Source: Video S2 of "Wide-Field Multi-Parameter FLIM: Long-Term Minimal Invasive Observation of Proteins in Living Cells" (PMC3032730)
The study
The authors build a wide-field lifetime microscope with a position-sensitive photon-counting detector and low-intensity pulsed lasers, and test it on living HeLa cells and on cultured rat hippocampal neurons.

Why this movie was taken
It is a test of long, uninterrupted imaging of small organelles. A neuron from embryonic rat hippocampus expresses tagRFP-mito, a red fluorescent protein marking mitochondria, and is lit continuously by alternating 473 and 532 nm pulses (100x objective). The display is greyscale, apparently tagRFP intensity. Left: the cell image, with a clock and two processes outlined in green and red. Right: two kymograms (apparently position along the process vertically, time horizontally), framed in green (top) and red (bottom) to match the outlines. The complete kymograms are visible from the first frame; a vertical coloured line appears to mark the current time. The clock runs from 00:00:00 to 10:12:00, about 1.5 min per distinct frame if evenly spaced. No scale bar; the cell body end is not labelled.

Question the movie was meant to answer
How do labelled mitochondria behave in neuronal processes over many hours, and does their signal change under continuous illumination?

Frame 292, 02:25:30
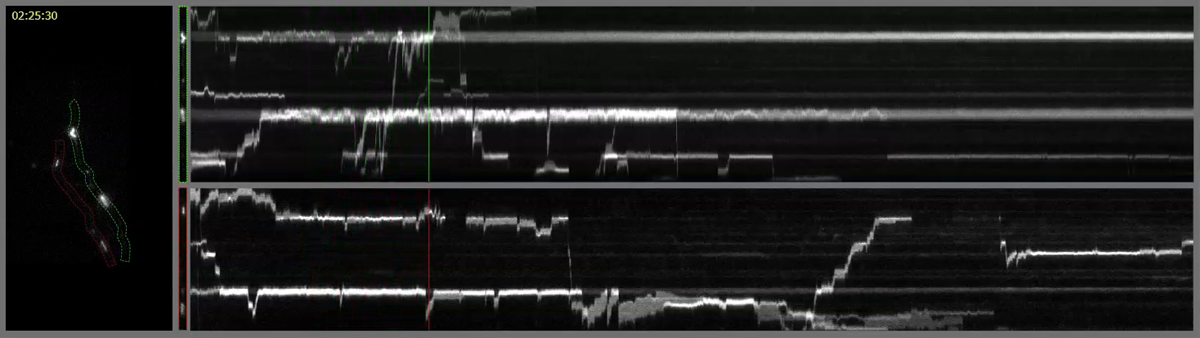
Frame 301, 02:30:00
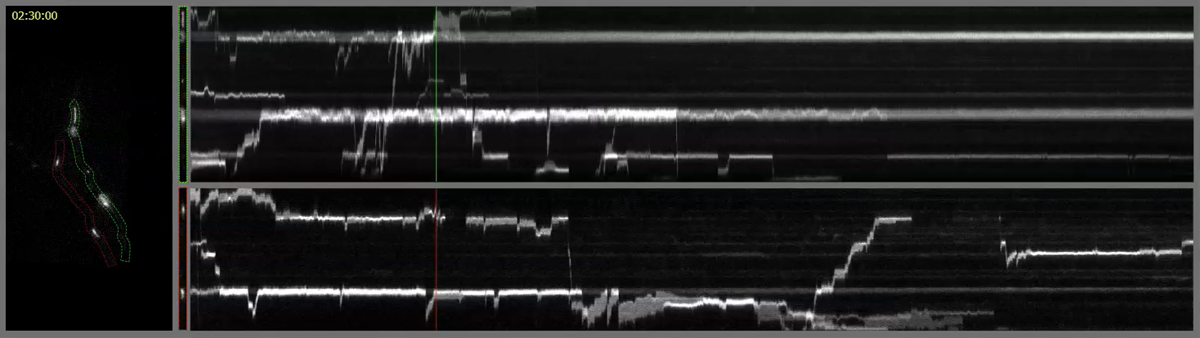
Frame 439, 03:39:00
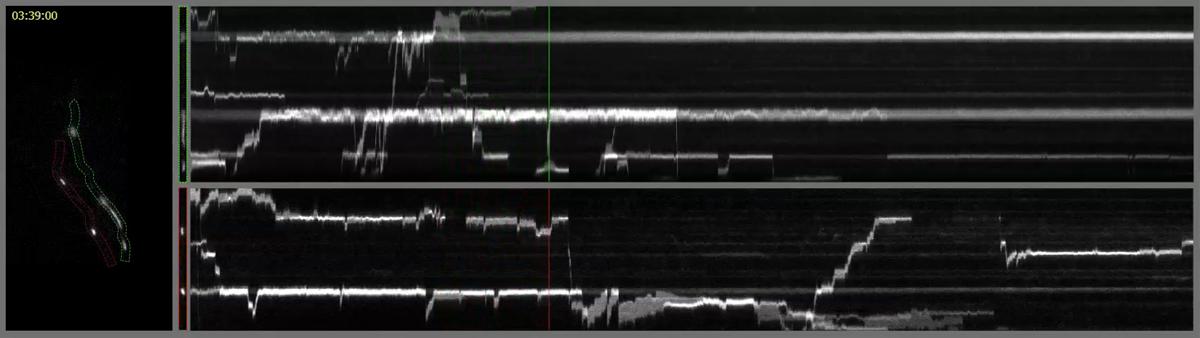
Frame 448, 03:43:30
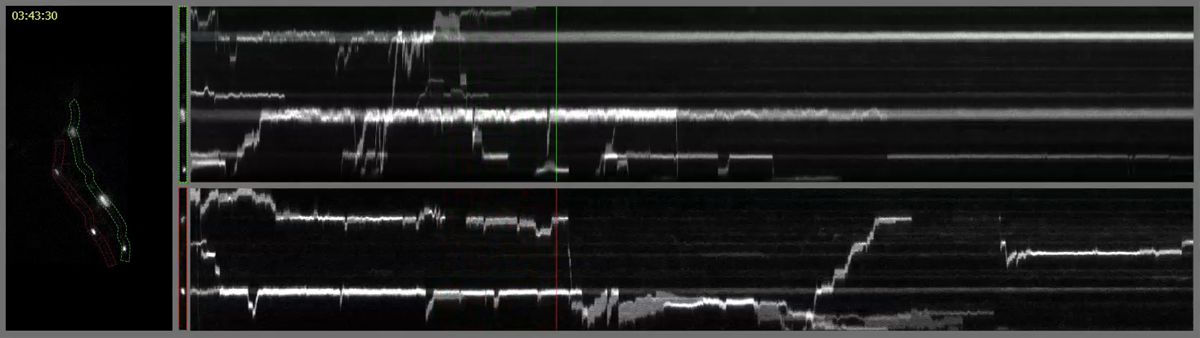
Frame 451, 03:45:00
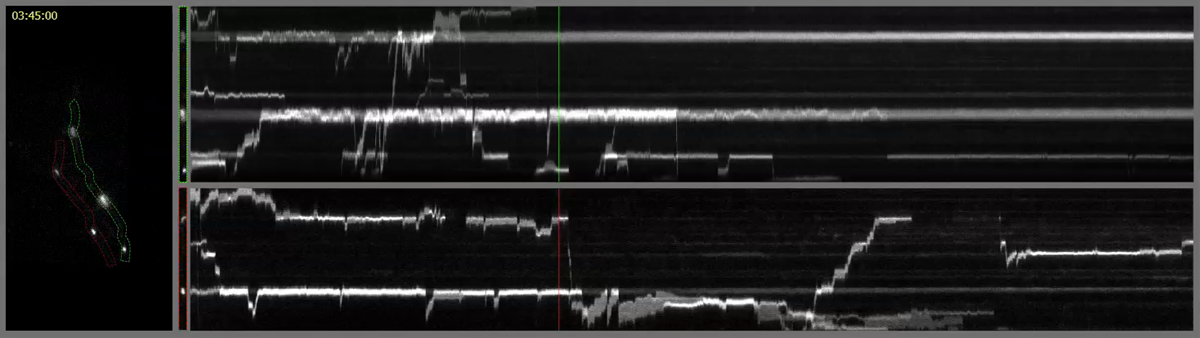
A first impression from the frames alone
Long thin strands repeatedly extend from the capture site toward the lower end; they may be real tubulation or travel recorded within one integration. Seen: a long, dimmer body extends from or below the capture site on four occasions, always toward the lower end. At 3:39 the site drops to its stationary level and is refilled by 3:40:30; at 4:57 the strand coincides with a lasting departure. Known: motors can draw mitochondria into thin tubules that recoil. Alternative not raised in the notes: if each displayed frame integrates photons over much of its interval of about 1.5 min, a compact mitochondrion making a quick run or round trip would be recorded as a dim strand. The one-column vertical streaks in the kymogram would fit this. The two readings imply different biology: stretching against an anchor, or fast excursions with precise return.

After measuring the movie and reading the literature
Mitochondria lengthen when leaving a resting cluster
In one nerve-cell process, dim strands beside a resting cluster of mitochondria are partly truly elongated mitochondria and partly motion blur, and the original paper already says that moving mitochondria are elongated.

What could not be tested comes first. The deciding test, bins of seconds from the stored photon stream, cannot be run here, and there is no membrane marker. Cause (motors, anchoring, fission) is untested. All four events come from one process of one neuron, and the only other movie (HeLa cells) cannot repeat them.

The strands are real signal at 4 of 4 times, but only 3 of 4 fit the description. At 1:45 the body was returning: it had left at 1:40:30, was compact beside the site, then lengthened and came back over about 5.5 minutes. The direction is not always downward: another body leaves upward near 2:05.

The assumed 1.5-minute integration is doubtful. The clock implies 30 s per file frame, of which a third were decoded, and the kymogram is finer than 90 s: it has no periodicity at that spacing, and no phase at which the columns fit 90-s bins, unlike a synthetic control.

With this finer record the four events separate. At 2:52 an elongated body keeps both ends within two pixels in 9 of 9 columns and is half that length in 6 of 6 later columns. In the second process a body about 20 pixels long lasts about 25 minutes and then shortens. Both long-lasting bodies measured (2 of 2) therefore show real elongation, not blur. At 3:39 the strand is long in two successive columns with the site low, then merges; smear is less likely but possible. At 4:57 the site is still almost full beside a faint strand, then signal appears further down and the loss is lasting: a departure with blur.

Several measurements speak against simple 'whole mitochondria come and go'. At 2:52 the site refilled while part stayed outside, so the signal split. The dip between site and strand is clear in the first column of 2:52 and 3:39, weak in the next and absent on return. How empty the site became depends on the reference: nearly empty against the late level, but about one third left against the level before the cluster formed. A stretched, anchored mitochondrion thus remains possible for 2 of 4 events, but full detachment is clear in the other 2.

The source paper already states that moving mitochondria are elongated, stationary ones ovoid, and that the two fuse and divide. Its Methods give no bin length but say bins were chosen afterwards. Fig. 5 shows another neuron. PMC10215794 covers motor-pulled protrusions. No new biology is left; the finding is ordinary.

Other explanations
(a) Travel smear of a compact organelle. About 0.6 for 4:57, 0.25 for 3:39, under 0.05 for the 2:52 fixed-end body and the red body. FOR: narrow one-column streaks exist; at 4:57 the split fits a late departure. AGAINST: fixed ends in 9 of 9 columns at 2:52; two successive emptied columns at 3:39.
(b) Tubule drawn from an anchored mitochondrion, then recoil or break: 0.2 for 3:39 and 2:52, under 0.05 for 1:45 and 4:57. FOR: precise return at 3:39; at 2:52 part recoils and part is left behind, as a stretched and broken tubule would do; up to one third of the signal may remain at the site by the strictest reference; strands are slightly narrower (2.5-2.9 against 2.6-3.1 px, near the resolution). AGAINST: dips beside the site, and full detachment in 2 of 4 events.
(c) Focus change, drift or codec artefact: under 0.02. Neighbouring bodies stay sharp and in place, and strands are in both cell frames and kymogram.
(d) Fission, fusion, or several mitochondria end to end: compatible with the best explanation, and not separable with one matrix label.

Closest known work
PMC3032730 (source, opened): same movie and the same general statement on shape. Differs: no single-event or blur analysis.
PMC10215794 (review, opened): thin mitochondrial protrusions that extend and retract rapidly, KIF5B- and microtubule-dependent, pulled on immobilised organelles. Same: extension and retraction. Differs: here full detachment in 2 of 4 and anchoring unproven.
PMC4705540 (Drosophila axons, opened): stationary and moving mitochondria fuse and divide regularly. Differs: there stationary ones are larger; no stretch over seconds to minutes.
PMC10998583 (tail-autotomy fission, opening lines only): a tail-like tubule protrudes and disconnects; a possible parallel to 2:52, untested.
Left as new: only the per-event description and the note that the kymogram is finer than the decoded frames; no new biology.

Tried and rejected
- Transverse width as a tubule test: not decisive, near resolution.
- f437, 438, 440, 441: not decoded, duplicates returned.
- Envelope count of 119 columns as sole evidence for fine bins: rejected after the synthetic control showed that it depends on phase; the scan over all phases is used.
- My earlier statement that whole mitochondria explain most strands: narrowed, because at 2:52 the signal split and the site reference is uncertain.
- Ends measured in windows beginning at the site: lower limits touched the window; re-measured away from the site.
- Micrometres and speeds: no scale bar, not attempted.
- Exact photon conservation: fails in kymogram columns with strands.
- Failed scripts: checks (in part) and 8.

